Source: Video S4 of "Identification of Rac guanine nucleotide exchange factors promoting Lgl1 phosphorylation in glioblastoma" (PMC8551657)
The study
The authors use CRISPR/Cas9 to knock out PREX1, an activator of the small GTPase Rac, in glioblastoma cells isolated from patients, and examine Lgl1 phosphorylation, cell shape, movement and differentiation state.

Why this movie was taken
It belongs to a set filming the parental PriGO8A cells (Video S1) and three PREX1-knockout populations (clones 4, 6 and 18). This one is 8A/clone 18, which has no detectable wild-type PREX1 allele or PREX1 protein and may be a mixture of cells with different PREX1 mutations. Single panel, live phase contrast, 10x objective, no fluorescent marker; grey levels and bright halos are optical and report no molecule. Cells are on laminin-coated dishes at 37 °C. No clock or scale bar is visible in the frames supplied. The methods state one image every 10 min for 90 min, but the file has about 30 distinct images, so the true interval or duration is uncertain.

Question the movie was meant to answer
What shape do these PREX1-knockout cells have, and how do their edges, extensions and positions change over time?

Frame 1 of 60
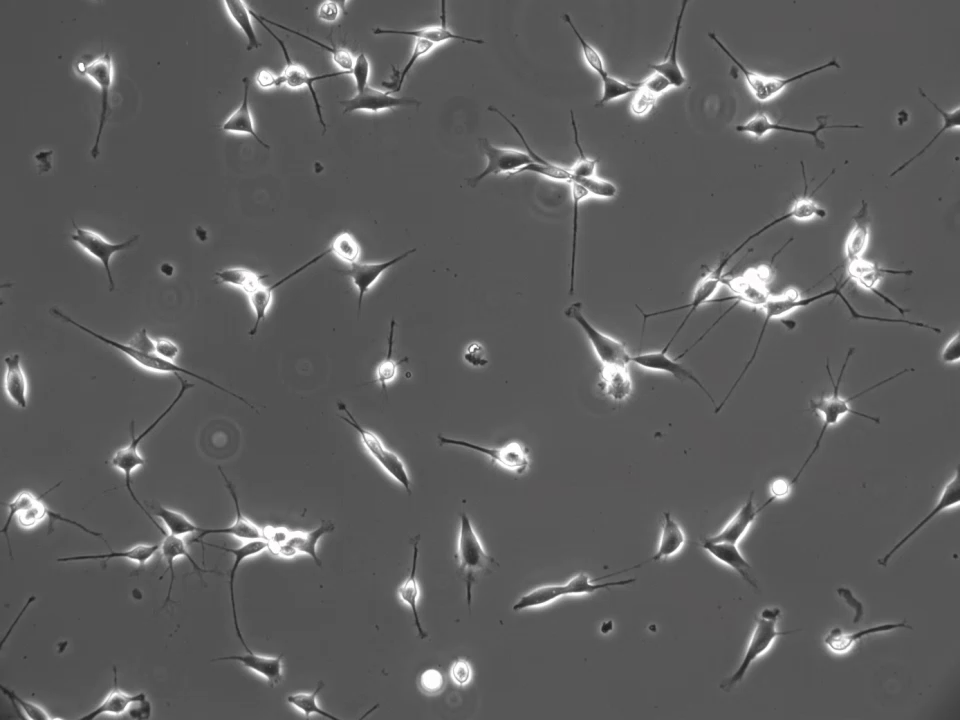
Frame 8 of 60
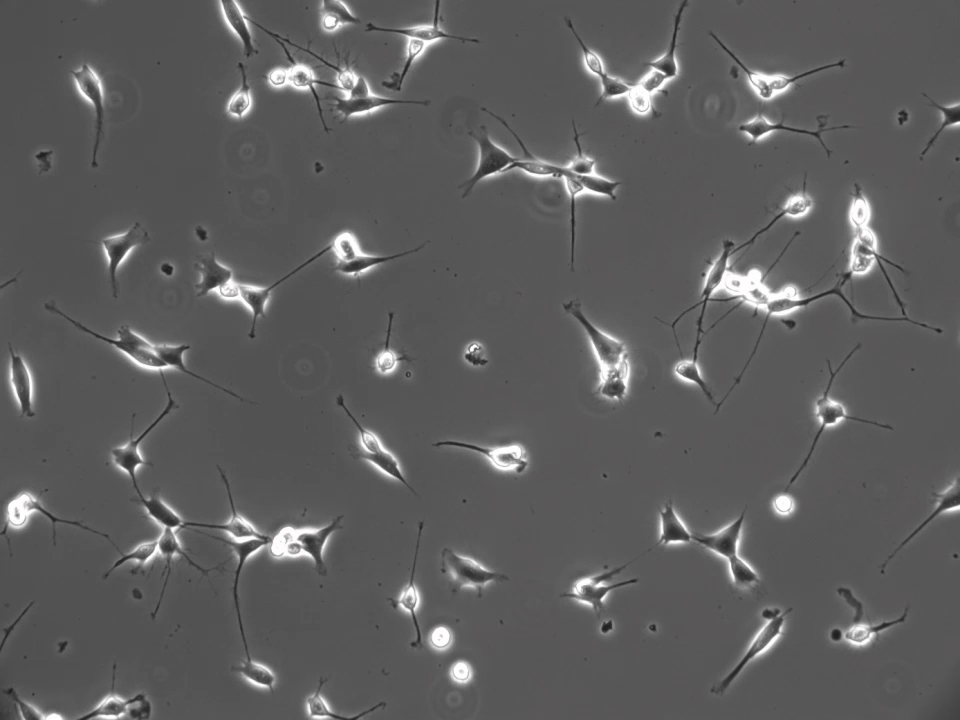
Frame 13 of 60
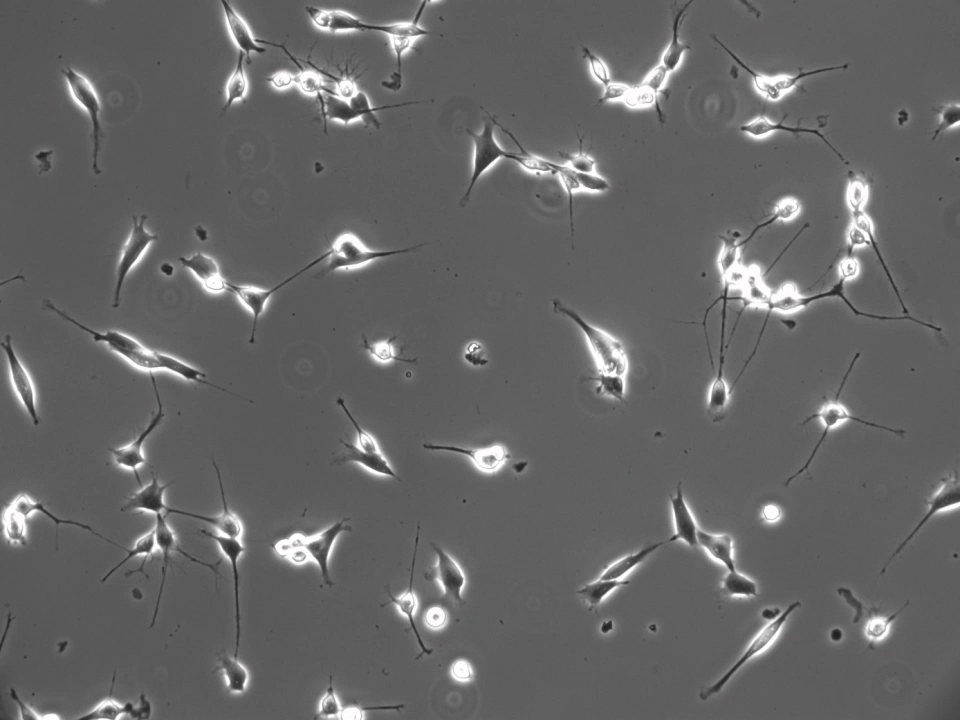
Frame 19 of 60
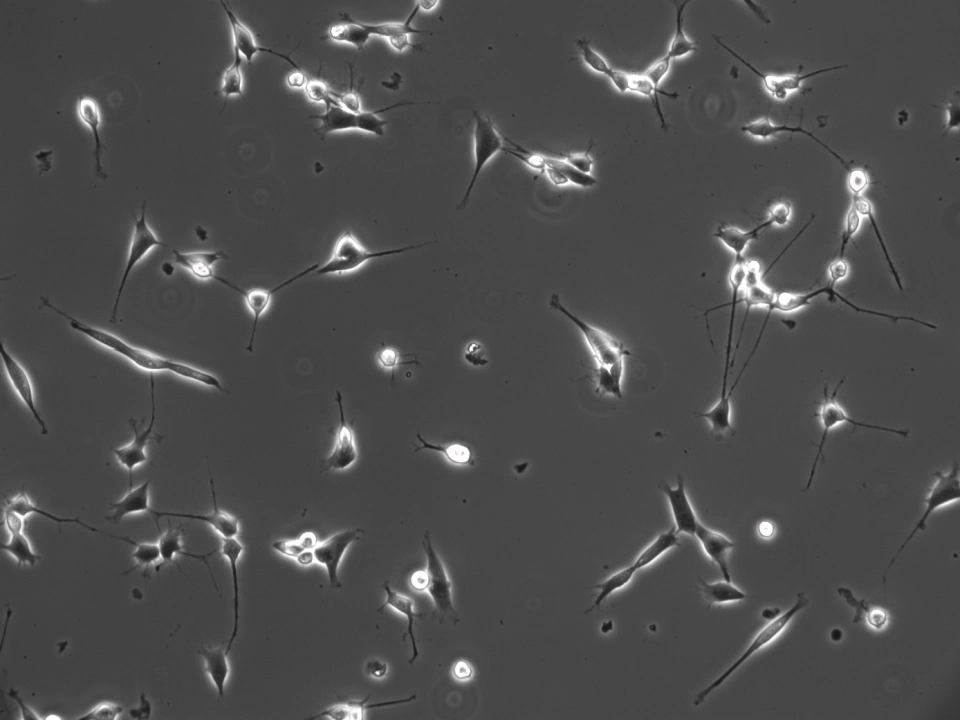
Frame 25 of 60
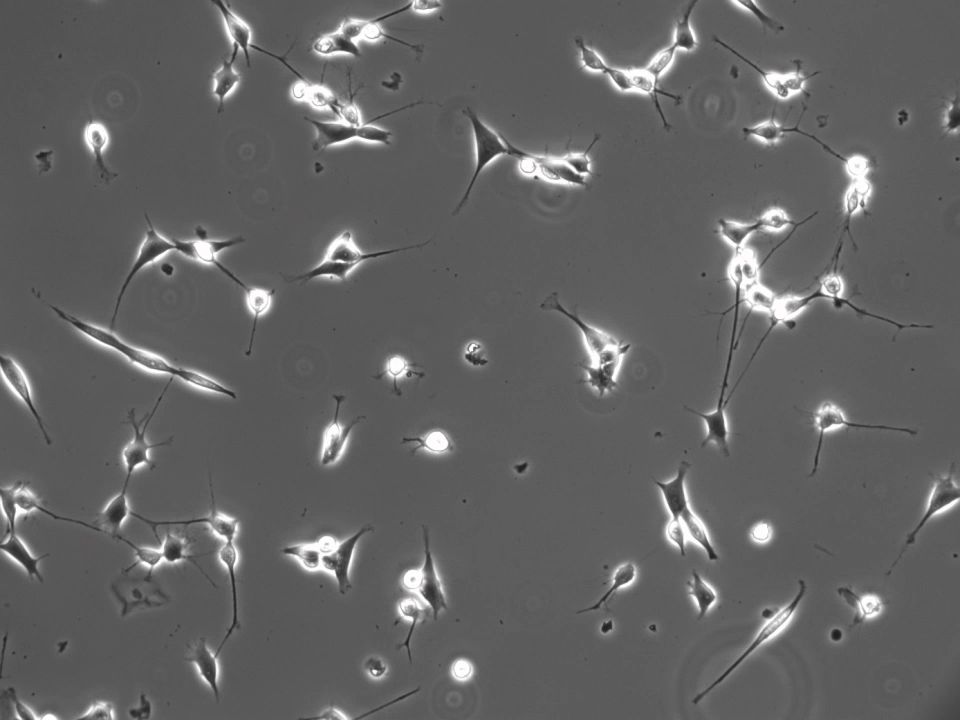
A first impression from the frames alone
Cell body swings like a pendulum around a nearly fixed process tip. Seen: the knobbed tip creeps only a little, yet the body beneath it passes from one side of the tip, through directly below it (about frames 19-25), to the other side by frame 55. The arm shortens while the body rotates clockwise by roughly a quarter turn, mostly in one sense. This differs from the straight soma advance in the notes. Inference: the tip holds a durable laminin adhesion that acts as a pivot, while transient sheets or spikes at the body pull it sideways. If there are two cells, this could be doublet rotation. The repeated fan-like edge on the body would supply lateral traction.

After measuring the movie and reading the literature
One cell pair pivots around a process tip
In one pair of touching glioblastoma cells, the rounded cell swung about a quarter turn around the slowly creeping tip of its thin process while a flat crawling cell moved with it; none of 11 other processes checked did the same, and what drove the swing is untested.

The event is real but was seen once: 1 of 12 process arms measured made a quarter turn, 0 of 6 in the three other movies opened. What causes it was not tested, because the film shows no force, adhesion or nuclei, and its 60 frames are ten pictures 10 min apart.

Seen: measured from the knobbed process tip, the rounded cell body lies 38 degrees to the right of straight down at the start, nearly below at frames 19-25, and 54 degrees to the left at the end. Body, arm and thresholded outline agree on 85-93 degrees clockwise, and nearby debris does not move. It never swings back, so it is a pivot, not a pendulum; two 10-min bursts supply two thirds. The tip is nearly still only in frames 7-31, then creeps, 29 pixels in all against about 75 for the body, while the arm shortens by more than half. Two cells are present: the bright spindle owns the knob, and a dark flat cell owns the fan.

Inferred: a tethered cell dragged by its flat neighbour. The flat cell travels the same arc. Steps that follow a left-facing fan average 17 degrees clockwise, the others 1.5 (p = 0.024), but I scored the fan knowing the outcome and there are only nine steps. A durable adhesion at the tip is plausible and unproved.

Evidence against a general rule is substantial. Touching another cell is not enough: pairs in clones 4 and 6 turned 1 degree each, and of six touching or attached arms only the focal one made a quarter turn. Lone cells reached 25-27 degrees without a partner. In the parental film an arm running to a neighbour turned 46 degrees while its tip moved, so turning arms are not confined to knockout cells. A neighbouring cluster in the same film turned about 28 degrees the opposite way while its tip travelled. I therefore put partner-dragging at 0.45 for this pair, and make no claim about PREX1 or other pairs.

In the source paper I opened Figs 1, 4 and 5 and keyword passages of text and Methods. They describe extensions, lamellipodia and speed; turning is not mentioned in them or plotted. The nearest known result is periodic rotation of MDA-MB-231 doublets about their own centre. Tip grip and process tension moving the soma are also known. What remains is one pair turning about an external process tip: a modest variation, worth a low score.

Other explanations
1. Ordinary soma advance with a change of heading, exaggerated by a short arm: 0.2. For: arm shortens by more than half; the last 34 deg is at 27 px radius; a lone S4 cell turned 27 deg while shortening its tail. Against: the 27-deg burst occurs at 42-50 px radius with 24 px sideways movement.
2. Doublet rotation, cells swapping around each other: 0.15. For: the partner shows on both sides of the soma; published elsewhere. Against: the whole pair turns about an external tip (mask 39 to -54 deg).
3. Tip replaced between images, no continuous pivot: 0.1. For: 10-min gaps, changing tip shape, two processes at frame 1. Against: position within about 3 px in frames 7-31. Not decidable here.
4. Other or mixed: 0.1.
5. Drift or splice: excluded. Clockwise rule: not supported; the neighbouring cluster turned about 28 deg the other way.

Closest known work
Nearest: PMC8491951 (passages opened): MDA-MB-231 doublets rotate robustly and periodically with reversals on 2D. Same: sense-persistent turning of a touching cancer-cell pair. Different: about the pair's own centre. What is left as new: one pair turning about one member's external process tip.
PMC7490296 (passages opened): growth-cone traction and process tension pull the soma; neighbours add force. Same ingredients; axial movement.
PMC3522601 (passages opened): Schwann cells on laminin, leading front pulls soma. Isolated cells, axial.
PMC5352422 (passages opened): PREX1 knockdown slows PriGO8A cells, 10-min frames; speed only.

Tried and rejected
Against my reading: contact alone does not predict swing (1 of 6 touching or attached arms; two pairs at 1 deg); a lone cell turned 27 deg and another 25 deg and back; the PREX1-positive parent has an arm turning 46 deg; the first lead-lag test was uninformative. The fan-side permutation (p = 0.024) is post hoc and unblinded. Rejected: pendulum, clockwise rule, drift. Method failures: phase correlation follows moving cells; wide-window debris matching locked on wrong objects; two debris templates were lost in some frames and not used. Not runnable here: adhesion, force, nuclei, tip continuity. Not run: blinded survey of every arm. No micrometre conversion, as the movie has no scale bar.

